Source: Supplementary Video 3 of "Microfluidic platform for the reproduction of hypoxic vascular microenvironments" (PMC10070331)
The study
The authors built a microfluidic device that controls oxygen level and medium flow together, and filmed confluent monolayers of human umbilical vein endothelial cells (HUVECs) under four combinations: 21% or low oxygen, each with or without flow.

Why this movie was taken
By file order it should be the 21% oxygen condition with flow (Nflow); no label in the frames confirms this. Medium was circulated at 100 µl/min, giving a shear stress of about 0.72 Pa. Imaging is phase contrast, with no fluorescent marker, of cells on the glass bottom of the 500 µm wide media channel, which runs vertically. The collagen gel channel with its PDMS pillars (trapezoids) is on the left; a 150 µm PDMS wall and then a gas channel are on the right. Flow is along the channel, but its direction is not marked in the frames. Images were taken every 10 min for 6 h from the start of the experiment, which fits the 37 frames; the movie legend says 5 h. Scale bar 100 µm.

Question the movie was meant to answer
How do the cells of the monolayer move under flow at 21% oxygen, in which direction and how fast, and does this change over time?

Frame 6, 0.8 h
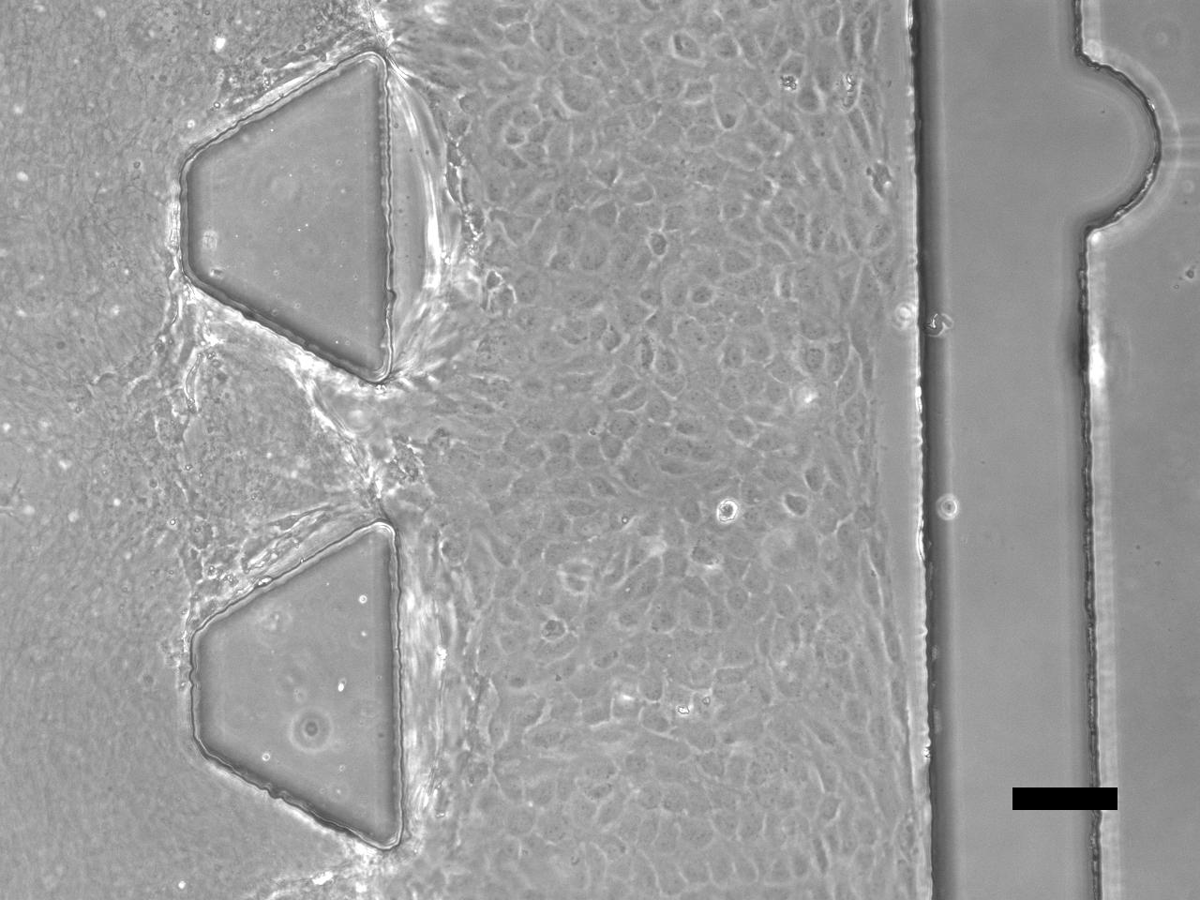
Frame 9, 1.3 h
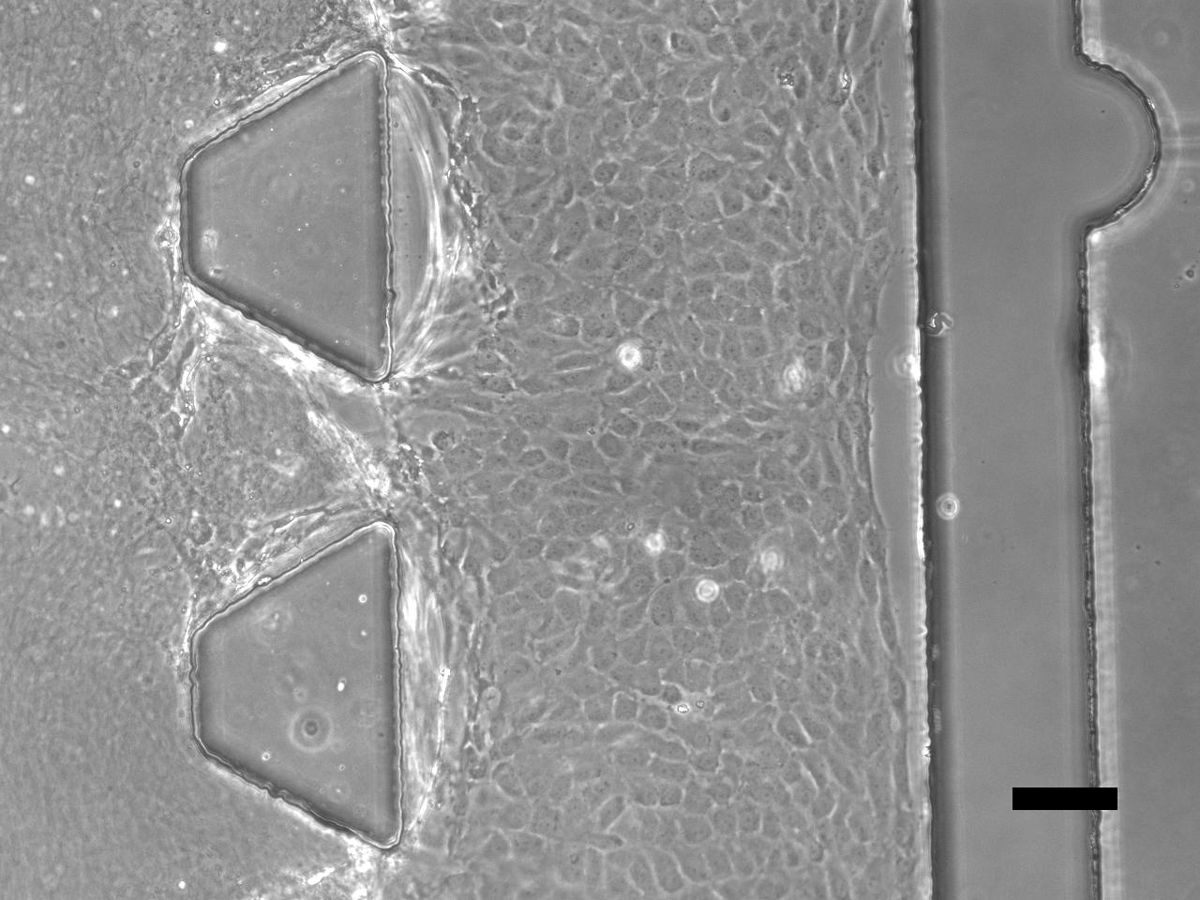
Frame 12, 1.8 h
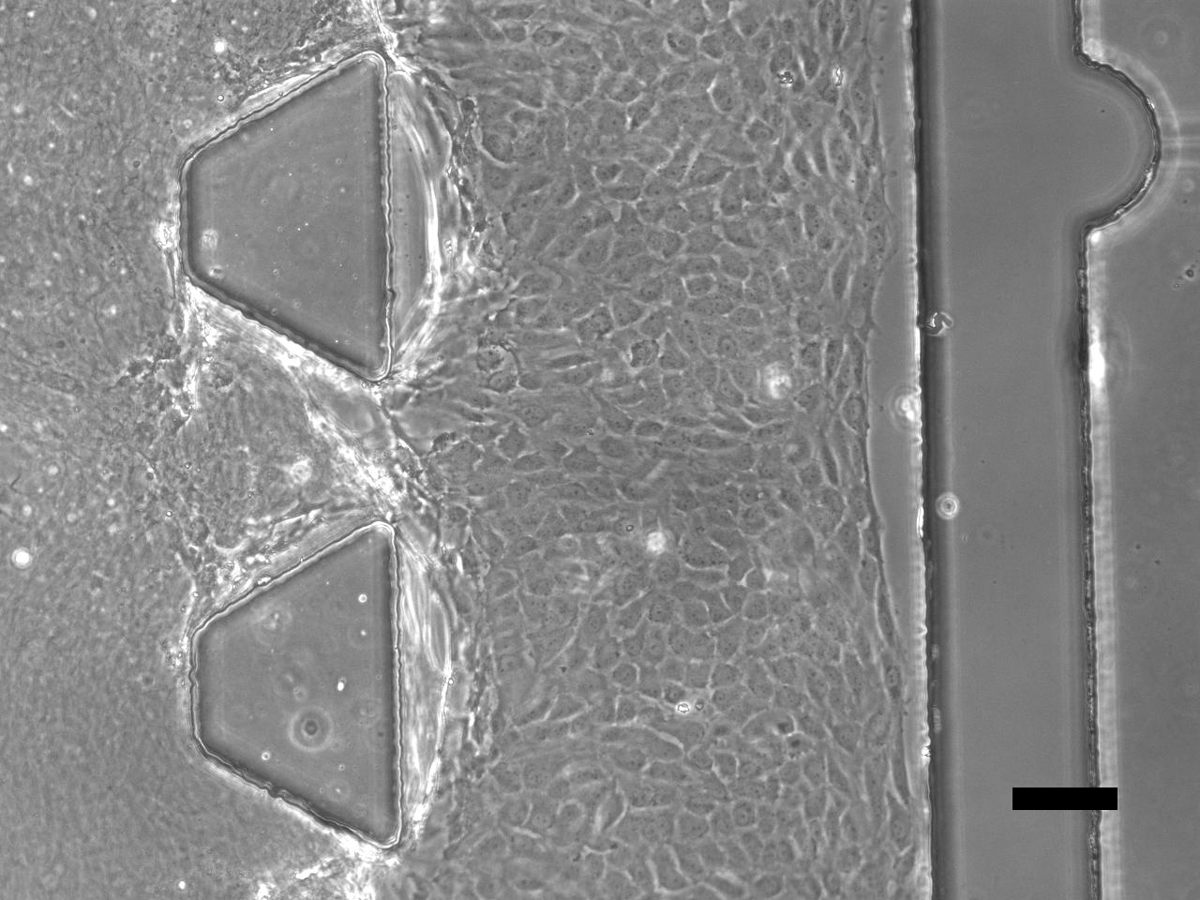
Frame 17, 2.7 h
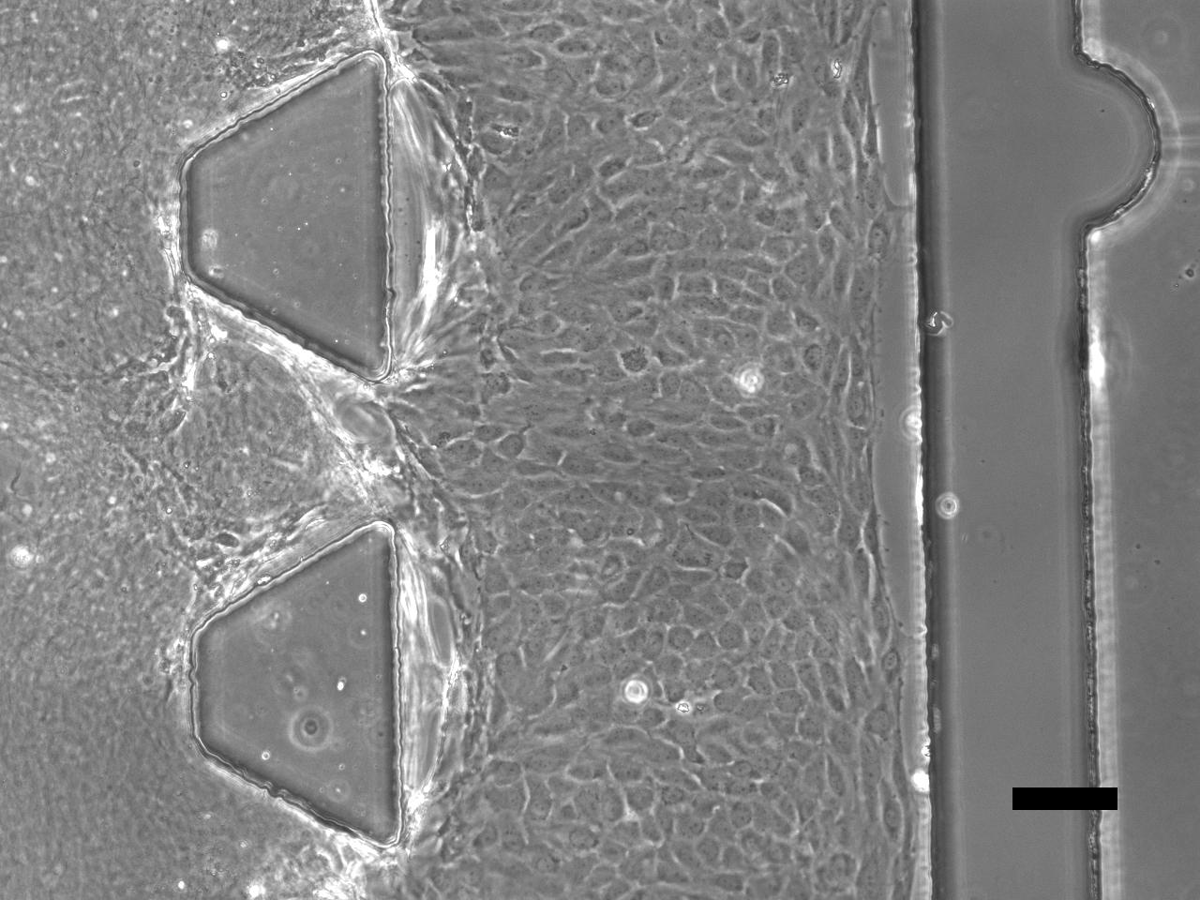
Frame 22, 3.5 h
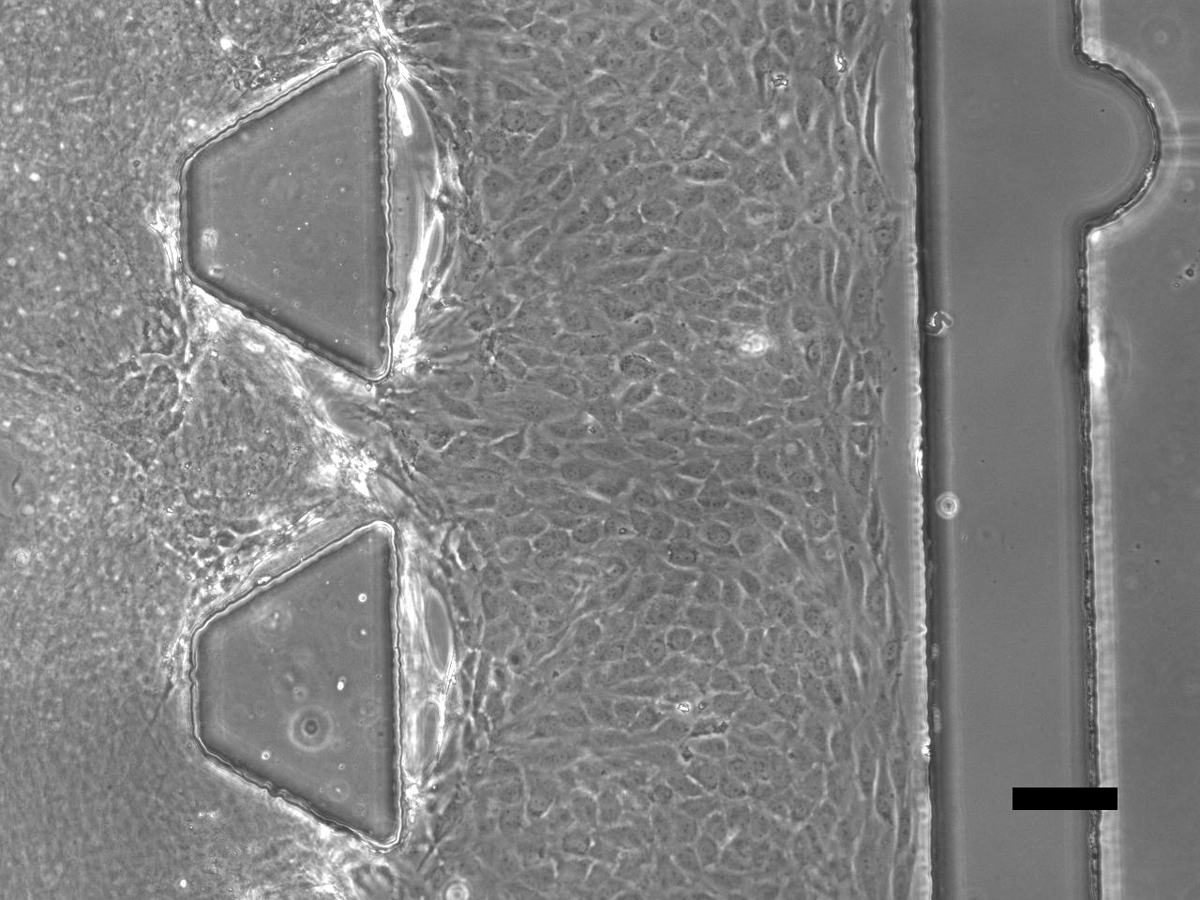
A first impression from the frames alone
Cells under flow take a weak axis across the flow while the sheet creeps toward the gel. The frames show a weak cross-channel axis from about 1.8 h, clearest opposite the pillar gap, with cells fanning around the pillars. The notes measure a gelward creep of 1.5-2 µm/h, about 10 µm in total. Shear usually brings HUVECs parallel to flow over many hours, so lack of alignment at 6 h is expected, but a transverse axis is not explained by shear along the channel. My inference is that pull from the gel-side margin through cadherin junctions, or flow leaking into the collagen through the gap, is a stronger cue than 0.72 Pa.

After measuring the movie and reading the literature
Flow-exposed vessel cells shift crosswise within three hours
In 2 of 2 movies with flow, and 0 of 2 without, vessel-lining cells in mid-channel lost their bias along the channel within about three hours, and in 1 of the 2 they became weakly crosswise; the cause was not tested.

The counts limit the claim. A net axis across the flow is in 1 of 4 movies; a shift toward it is in 2 of 2 flow movies and 0 of 2 static ones. There is one film per condition, conditions follow file order, and no test of cause could be run.

Endothelial cells are expected to lie along the flow. In this movie the mid-channel order goes from -0.10 to +0.12, crossing zero at 1 h and flattening by about 2.5 h. Early frames are out of focus, but blurring all frames alike leaves the change. The second flow movie goes from -0.19 to -0.02: it loses its parallel bias without becoming crosswise.

The creep is real but separate. It is about 0.8 µm/h for two hours, then about 2 µm/h, 9 µm in all, and after 2 h is several-fold faster opposite the gaps. The second flow movie turns with almost no creep, and patches that creep more do not turn more. So the creep does not account for the axis.

Location is mixed. In the main movie gap and pillar rows end equal (0.14 and 0.13), which meets one of the reader's refutation criteria. In the second flow movie only gap rows become crosswise, and one static movie has a less parallel axis at the gap. A gap cue may therefore contribute. Pull is weakened by the creep results; leakage is untested.

The upstream run, which the paper reports, overlaps the turn in both flow films. Tissue-scale strain is too small to rotate the texture, and local upstream displacement predicts local turning poorly.

The paper states flow-ward orientation at 6 h from 90 chosen cells, which this movie's mid-channel does not show. It does not mention a transverse axis in what I read; it plots the sideways velocity in Fig S9a. Supplement pages S4, S5, S8, S10 and S12 were not viewed.

Perpendicular HUVECs are known. At 2 and 20 dyn/cm2, 0.5 ng/ml VEGF-A gives that axis by 24 h. The device here was filled with EGM-2, which contains VEGF (established knowledge; dose unchecked), at 7.2 dyn/cm2. Another study finds parallel sheets at 1.4 Pa and perpendicular ones at 8 Pa, which speaks against shear alone. VEGF with shear is my best reading at about 40%, by inference. Only the early onset may be new.

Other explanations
1. Gap cue: gel-side pull or leakage into the gel, about 20% as main cause. For: early gap excess in the main movie; MOESM5 turns crosswise only at the gap; static MOESM2 has gap about 0 against pillar -0.2; late creep is gap-localised in the main movie, and gap exceeds pillar gelward velocity in 2 of 2 static movies at 2-6 h. Leakage would also need flow, as the shift does, and was not tested. Against: creep strengthens after the axis turned; MOESM5 has no creep; patch correlation of axis change with creep is 0.08 and 0.10; main-movie pillar rows turn as much as gap rows. A gap cue can add to the axis without being the main cause.
2. Upstream run compressing or stalling cells, about 20%. For: run and turn overlap in 2 of 2 flow movies, 0 of 2 static; in MOESM5 both are slower. Against: fitted strain in the band is at most about 0.012 per window in the two flow movies; patch correlation with upstream displacement is 0.14 and 0.13. Cell-scale versions are not excluded.
3. Chance between devices or settling of the initial pattern, about 15%; n = 2 and 2.
4. Focus or illumination, about 5%; the blur control was run on the main movie only.

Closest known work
Nearest: PMC7960671 (opened in passages). Same: HUVECs, perpendicular axis with 0.5 ng/ml VEGF-A, shear of 2 and 20 dyn/cm2 on either side of 7.2. Different: 24 h endpoint, no time course in the passages read, no gel channel. Left as new: only the onset within about 3 h at 0.72 Pa, net crosswise in 1 of 2 flow films.
PMC9165505 (opened in passages): HUVEC sheets parallel at 1.4 Pa, perpendicular at 8 Pa, the latter faster, both seen at 8 h. Same: perpendicular collective state within hours. Different: 8 Pa, and its low-shear result is parallel, which counts against shear alone as the cause here.
PMC7005002 (abstract only): lymphatic cells perpendicular in shear gradients.
PMC10070331 (source, opened): upstream run and vx plotted; opposite statement on axis.

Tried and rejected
Wall registration was replaced for velocities by pillar registration, because the main movie's wall box contains the fixed scale bar and hid about 2 px of vertical drift. Axis maps still use the wall-registered frames; shifts of 2 px (6 px in MOESM2) are small beside the 260 px band, but this was not rerun. A first PIV run returned nothing and was rewritten. Strain and patch correlations did not explain the axis. Cell outlines were not segmented; the axis is a texture measure backed by eye. Fig S11 angles were not used because their zero is not given in what I read. Searches for an early transverse phase gave no time-resolved match, which does not prove absence.

